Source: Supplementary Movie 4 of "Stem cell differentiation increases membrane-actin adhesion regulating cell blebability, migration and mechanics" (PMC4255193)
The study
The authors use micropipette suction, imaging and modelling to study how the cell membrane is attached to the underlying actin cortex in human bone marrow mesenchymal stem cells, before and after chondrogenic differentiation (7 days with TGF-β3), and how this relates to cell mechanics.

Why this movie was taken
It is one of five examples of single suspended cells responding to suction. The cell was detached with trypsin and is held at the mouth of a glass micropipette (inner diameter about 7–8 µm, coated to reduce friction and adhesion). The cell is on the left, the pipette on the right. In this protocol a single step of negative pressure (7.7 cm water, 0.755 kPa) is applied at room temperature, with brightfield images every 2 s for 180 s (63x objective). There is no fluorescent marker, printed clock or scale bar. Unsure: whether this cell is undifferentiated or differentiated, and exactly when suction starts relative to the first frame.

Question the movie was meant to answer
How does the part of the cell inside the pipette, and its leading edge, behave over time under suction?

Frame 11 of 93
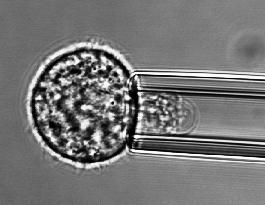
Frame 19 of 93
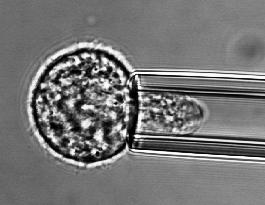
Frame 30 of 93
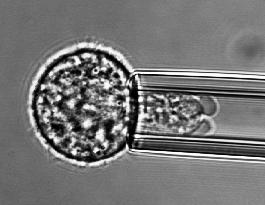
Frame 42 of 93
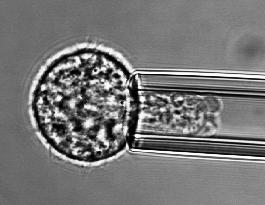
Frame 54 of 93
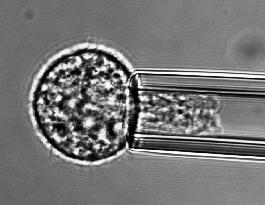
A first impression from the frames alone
Pinned cleft lets go abruptly, together with organelle entry into the older bleb. Seen: a sharp cleft holds between two blebs for many frames. Between frames 35 and 37 it moves forward and granules appear in the older bleb at nearly the same time, while the foremost membrane hardly advances. Inference: one cortical structure may have done two jobs, anchoring the membrane at the cleft and holding back organelles, so its tearing released both. That would be cortex rupture triggered by a loaded anchor, distinct from simple linker unbinding, which would free the membrane but leave the granule barrier intact.

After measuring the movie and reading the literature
Cleft between two blebs opens, then membrane peels
In one stem cell sucked into a glass tube, the notch between two neighbouring membrane bulges gave way within a few seconds and the outline then moved forward progressively down the older bulge over about 13 seconds; whether the cell's inner skeleton tore was not tested.

The tests that would decide this finding, labelled actin and membrane at faster frame rates, cannot be run here; cortex rupture is therefore untested. The described event is one event in one cell. Counting similar clefts gives three events in two cells: this movie at frames 35-43 and 53-59, and Movie 3 at frames 9-15.

Seen: an older lower bleb and a younger upper bleb meet in a sharp notch. The notch outline crept about 1 px, stood still in frames 35-36, then moved about 4 px in one frame, against a quiet median of 0.34 px, while the foremost membrane moved about 0.3 px. Walls drifted at most 0.15 px and the rest of the aspirated body was steady. So the abrupt release is real.

Two details refine it. The bright cusp fades in frames 35-36, before the outline moves in frame 37. The outline then advances progressively down the older bleb until about frame 43, roughly 0.17 um/s by an inferred scale. An inner bright line remains where the older outline was, and the lower half of the dark line behind the bleb persists. This fits a further bleb that starts at the notch and detaches membrane from the older one.

Granule entry is unresolved. Texture climbs slowly and the darkest spot was already present in frames 28-30. Yet change inside the older bleb does peak at frame 36, just above the body maximum, which favours the first reader.

Other events are mixed. Movie 3's notch gives a new bleb in one frame that sweeps over the older bleb without visible granules, but its granular body lies well behind, so this only weakly tests a shared barrier. The second event in this movie speaks against both parts: its cusp is still visible after the new bleb forms, and that bleb stays bounded. The sweep is thus 2 of 3, and the inside-first order is measured in 1 of 3. Movie 5 keeps a notch ring without abrupt release in the frames viewed. The dark line's contrast also dips to 44-54 in frames 42-50 before recovering, and brightfield shows one plane.

The paper reports repeated blebbing, cortex regrowth and a model of new blebs from old, but not this notch behaviour in what I read. Concave-site blebbing, spreading adhesion failure and mixed detachment and rupture are known elsewhere. What is left is a new case of known mechanisms; a local break as trigger is possible but not shown.

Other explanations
(a) One cortical structure tears and frees both membrane and organelles (first reader). For: cusp, material behind it and older-bleb texture all change around f36. Against: texture climbs slowly and is partly pre-existing; the diagonal line persists; the cusp survives in B. C shows release without visible granules, but its granular body lies well behind the cleft, so it is a weak test. As a break confined to the cleft 0.2; as tearing of the whole barrier under 0.1.
(b) Linker failure alone, with the texture change optical (old outlines and folds now inside). For: sweep, persistent inner lines, C. Against: cusp fades first in A. 0.3.
(c) Geometry: the cleft fills as two bulges round out or rotate out of plane. For: single plane, A's small size (about 7 px). Against: one-frame 4-px step and delayed rise below. 0.2.
(d) Drift, refocus or splice: wall drift 0.15 px or less, stable body, ordinary frame differences. 0.02.
Rivals (a) and (b) are sub-forms of, or overlap with, the best reading, so these numbers do not add to one.

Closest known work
Nearest: PMC4255193 (source, opened): same movie, repeated blebbing, new bleb from old; no cleft or sideways spread found. PMC4769141 (opened, passages): same group and assay, repeated detachment and new cortex with LifeAct; no cleft in the passages read. PMC5532237 (opened, passages): Dictyostelium blebs start preferentially at concave regions, where membrane tension helps detachment; same geometric idea in migrating amoebae. PMC5709380 (opened, passages): model in which adhesion failure propagates, citing peeling theory; no cleft. PMC12139798 (opened, passages): actin liposomes bleb by detachment or rupture, and detachment can be followed by rupture; not cells. PMC9037949 (abstract only): cortex rupture in Dictyostelium. Left as new: only the description of a notch between two suction blebs as the starting point of a further sweep, in 2 cells.

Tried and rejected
The first cleft tracker (high threshold) failed on the faint upper halo; the lower threshold still gives outliers (row 127 in f39-40; row 103 in f48). The fixed-box texture score cannot separate granules from the bleb rim. The row-time correlation of 0.95 overstates significance because neighbouring rows are not independent. The Movie 3 tracker jumps between halo and older outline at rows 117-123, so only the overall sweep is used; its texture box doubled from 4.0 (f11) to 8.5 (f17), partly as outlines crossed it. Event B was judged from images and the notch position, not with its own peel test. Drift, focus change and splicing were tested and rejected.

